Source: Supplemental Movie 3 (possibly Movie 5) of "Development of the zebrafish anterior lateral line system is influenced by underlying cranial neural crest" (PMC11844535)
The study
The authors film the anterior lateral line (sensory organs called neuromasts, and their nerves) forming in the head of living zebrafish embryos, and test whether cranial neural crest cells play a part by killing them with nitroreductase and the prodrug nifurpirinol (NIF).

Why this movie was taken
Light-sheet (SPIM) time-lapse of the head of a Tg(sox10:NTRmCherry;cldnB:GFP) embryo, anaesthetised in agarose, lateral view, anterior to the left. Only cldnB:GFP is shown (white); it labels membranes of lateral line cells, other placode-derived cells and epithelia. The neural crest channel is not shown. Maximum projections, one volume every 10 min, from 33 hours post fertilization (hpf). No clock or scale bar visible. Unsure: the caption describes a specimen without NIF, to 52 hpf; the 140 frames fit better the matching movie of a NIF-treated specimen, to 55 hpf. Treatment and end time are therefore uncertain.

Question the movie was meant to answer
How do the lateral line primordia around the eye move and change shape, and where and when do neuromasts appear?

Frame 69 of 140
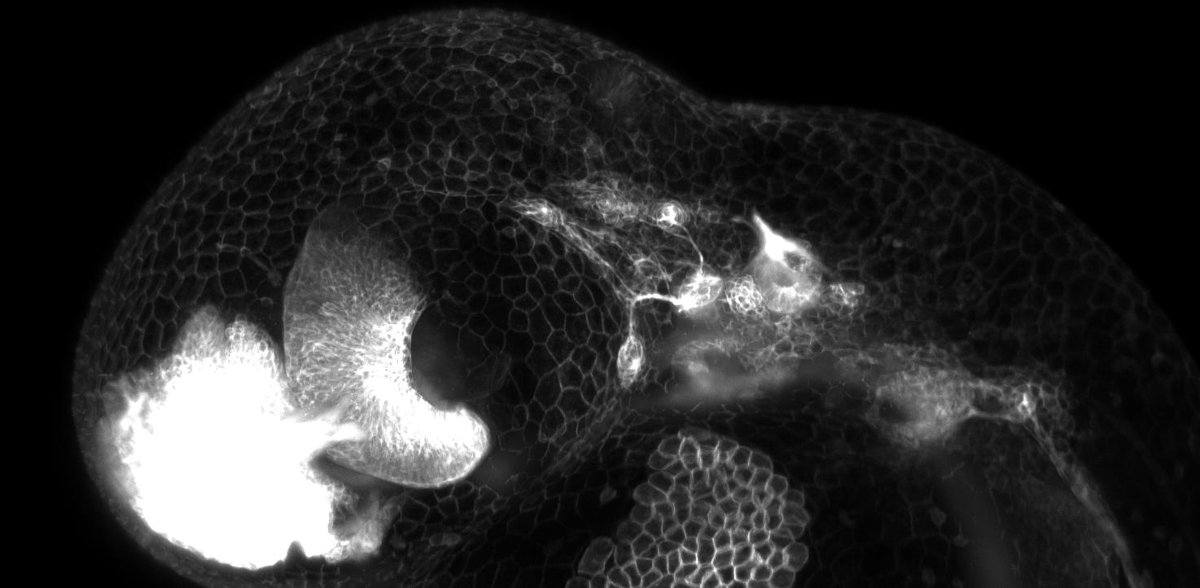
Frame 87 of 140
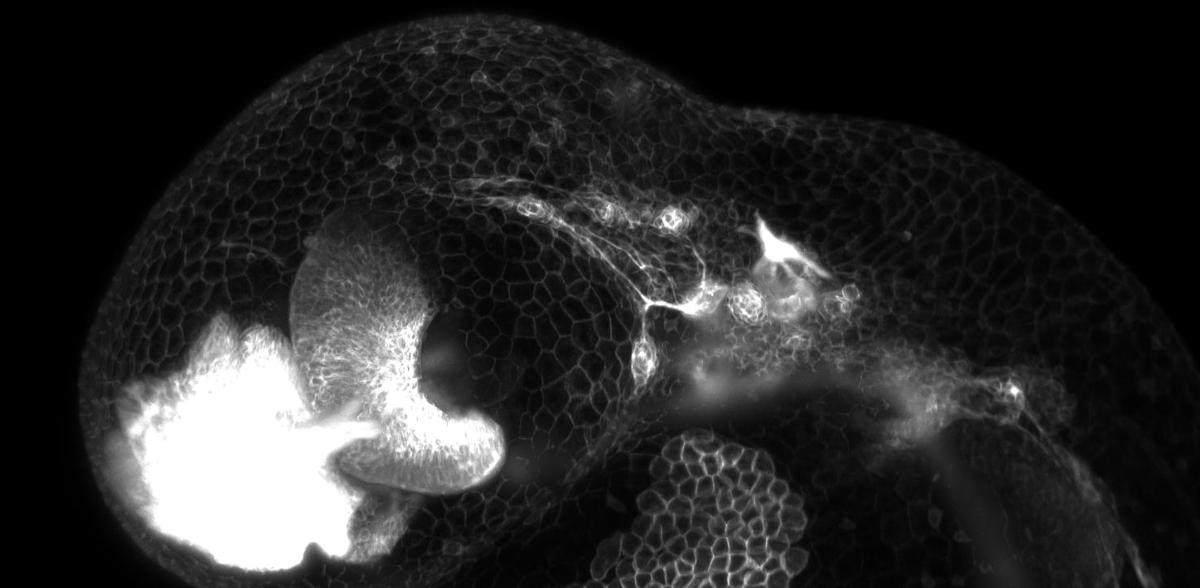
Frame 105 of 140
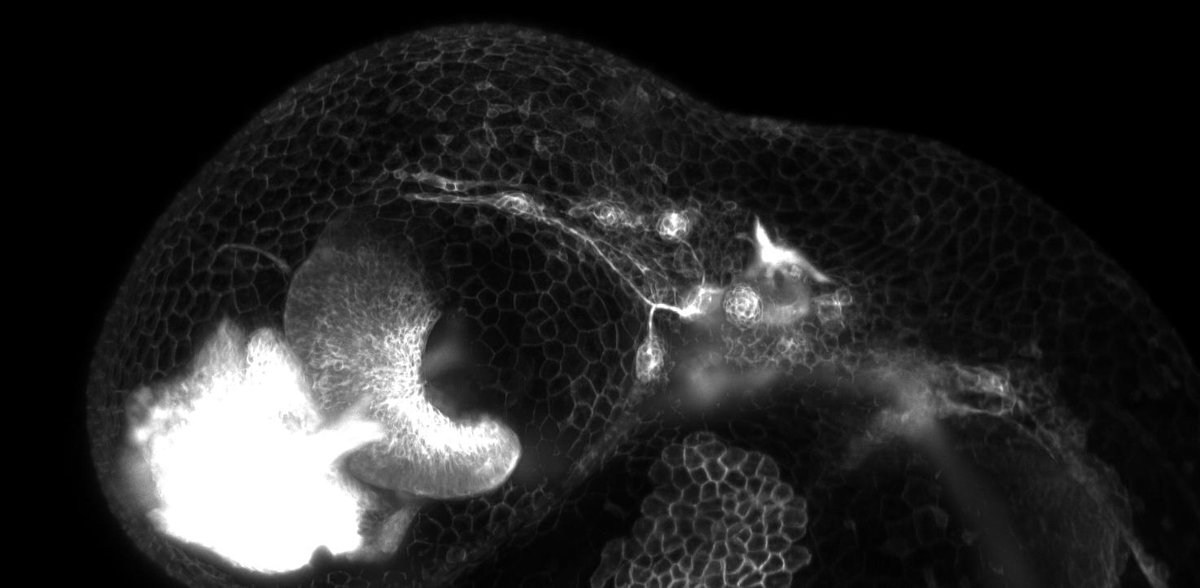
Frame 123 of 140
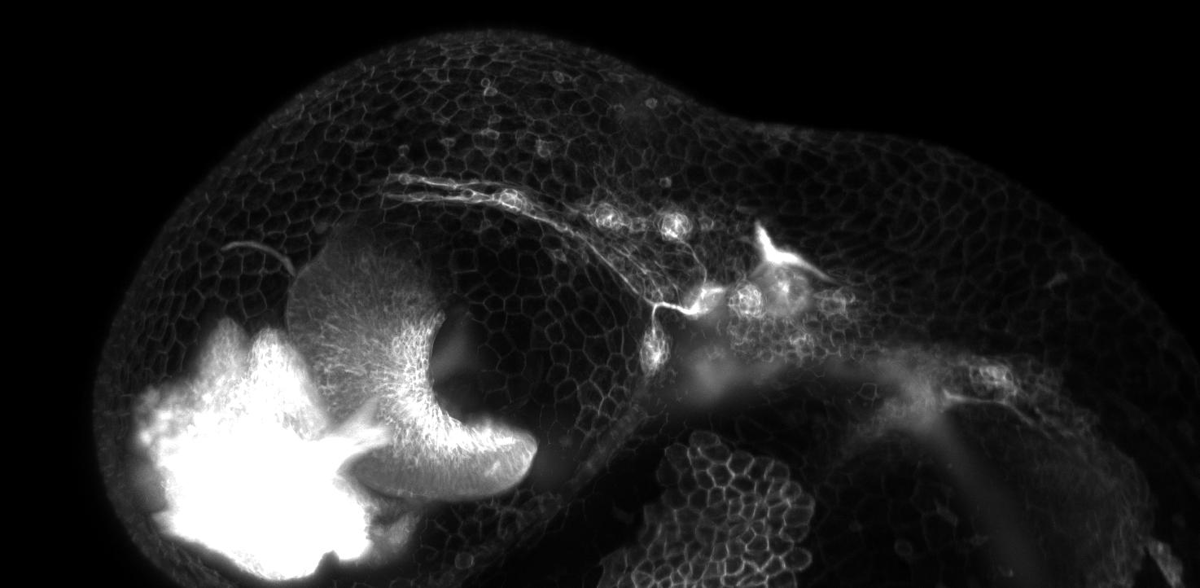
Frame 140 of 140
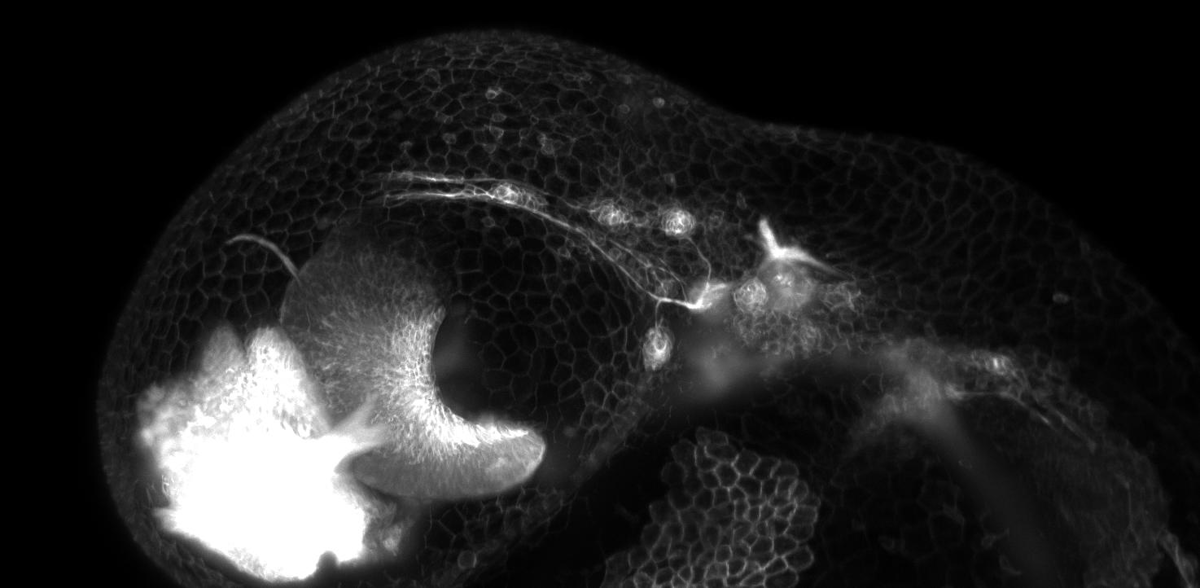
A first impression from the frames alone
A curved process seems to appear as an isolated segment first, then joins up with the eye margin and thickens. Seen close up: a short streak appears among the skin outlines around frames 56-64. By 69-72 it is a longer line, and from about 100 it is a smooth arc running behind or against the retinal edge, thickening to 140. Its front end stays nearly fixed. Inference: progressive thickening of a fixed track suggests axons bundling or cells joining an existing path, rather than a tip growing out. It may belong to the opposite side, whose supraorbital strand would then be well ahead of the near side's, since the near tips never reach so far forward. Other options are an ophthalmic nerve branch or a deeper vessel.

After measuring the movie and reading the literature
Hidden curved strand appears beside the early forebrain
In two of two fish embryos filmed there, one drug-treated and one untreated, a thin curved glowing strand appears in pieces between forebrain and eye; in both it slides relative to the skin outlines, so it is probably ordinary deeper anatomy, but its depth and identity were not tested.

What could not be tested comes first: these are maximum projections, so the depth and identity of the strand are unknown, and there is one embryo per condition.

The strand is real in 2 of 2 embryos whose movies show the region. In the main movie a short streak appears among the skin outlines around frames 50-62, a second, more anterior piece by 66-70, one arc by 84, and contact with the retinal edge, in projection, by about 108-116. Early on it is no brighter than skin borders, so faint links may be missed. Contrast dips from 25 to 16 between frames 70 and 92, then rises to 63 at frame 140, while the skin reference goes from 17 to 27. Width stays at 4-5 pixels from frame 70. It brightens and lengthens; it does not thicken.

It does not belong to the skin sheet. Between frames 100 and 140, 6 of 6 skin landmarks move down 4-8 pixels while the arc moves up 9, and 0 of 9 spacings across it shrink over frames 92-140. A fold swallowing skin is unlikely. That it lies deeper is inferred.

It does not need the drug. The files are shifted against their captions: the main movie matches Figure 8, the NIF embryo, and media-1 the untreated one of Figure 1F-I. In media-1 a streak appears near frame 24, about 200 pixels ahead of the supraorbital tip, and grows both ways. That makes the far-side lateral line improbable, though not excluded. The first reader's filling-in of a fixed track thus fits in part; bundling axons or joining cells remain untested.

Does it move with the brain? The evidence is split. In the untreated embryo, before a whole-embryo shift, the arc rises 26 pixels, the forebrain edge 21 and the skin 6-13. In the NIF embryo the thresholded forebrain edge falls 20 while the arc rises, though fading may bias it.

My best reading is a normal edge of the forebrain roof, about 40%; an axon bundle is the main rival, about 22%. The sulcus, roof and early choroid plexus are described there with other labels, but I found no report of cldnB:GFP in them, and roof expansion is mostly dated later.

The paper does not mention the arc in the passages searched. Figure 8 crops it out, Figure 1 does not visibly show it, and Figure 5B may, faintly. This is probably ordinary anatomy, useful mainly as a warning against reading the line as supraorbital.

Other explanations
1. Forebrain axon bundle (stria medullaris, supraoptic tract, olfactory axons), about 22%. For: track filling in, brightening at constant width, GFP-bright forebrain. Against: no visible join to the bright telencephalon. Not tested.
2. Other deep sheet or strand (orbital lining, meninx, muscle, ophthalmic branch), about 15%. For: place and shape. Against: none is expected to be cldnB-bright (general knowledge). Not tested.
3. Vessel, about 8%. For: vessels surround the forebrain choroid plexus. Against: an epithelial/placodal reporter. Not tested.
4. Skin fold or cell border, about 7%. For: edge-on skin is bright, and early pieces are as bright as borders. Against: the slide, and 0 of 9 spacings shrinking.
5. Opposite-side supraorbital strand (first reader), about 6%. For: general place. Against: in 1 of 1 untreated embryo the first streak is about 200 px ahead of the near tip and grows both ways. Not excluded without depth.
6. Drug effect or crest debris, about 2%. For: debris passes nearby and a faint magenta patch overlies the arc at f124. Against: the untreated embryo has it.

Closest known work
Nearest: PMC3520737 (opened in passages). Same: a sulcus between telencephalon and diencephalon whose roof becomes the tela choroidea. Different: other labels, roof expansion mainly 2-5 dpf, no cldnB:GFP arc in the passages read; its figures and movies were not viewed.
PMC4226144 (opened in passages): EGFP in diencephalic choroid plexus cells from 30 hpf in time-lapse; other reporter.
PMC5861362 (opened in passages): claudin 5a reporter in diencephalic choroid plexus from 24 hpf; other claudin, dorsal views.
PMC4761916 and PMC3483103 (not opened, abstracts): claudins 1-3 in rodent choroid plexus; a lead only.
Left as new: the segment-first appearance of this arc in cldnB:GFP, in two embryos, without a proven identity.

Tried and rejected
Thickening: measured, no trend. Skin fold: made unlikely by the slide and by 0 of 9 spacings shrinking. NIF-only structure: rejected by the untreated embryo. Opposite-side strand: made unlikely, not excluded. Display gain alone: contrast rose about fourfold against 1.6-fold for skin from f92 to f140. Movement with the brain: agreed in the untreated embryo, disagreed in the NIF embryo. Crest glia in the arc: only a faint patch, not pursued. Corrected after checking: net slide 13-17 px, not 17-20; untreated motion now ends before the whole-embryo shift.

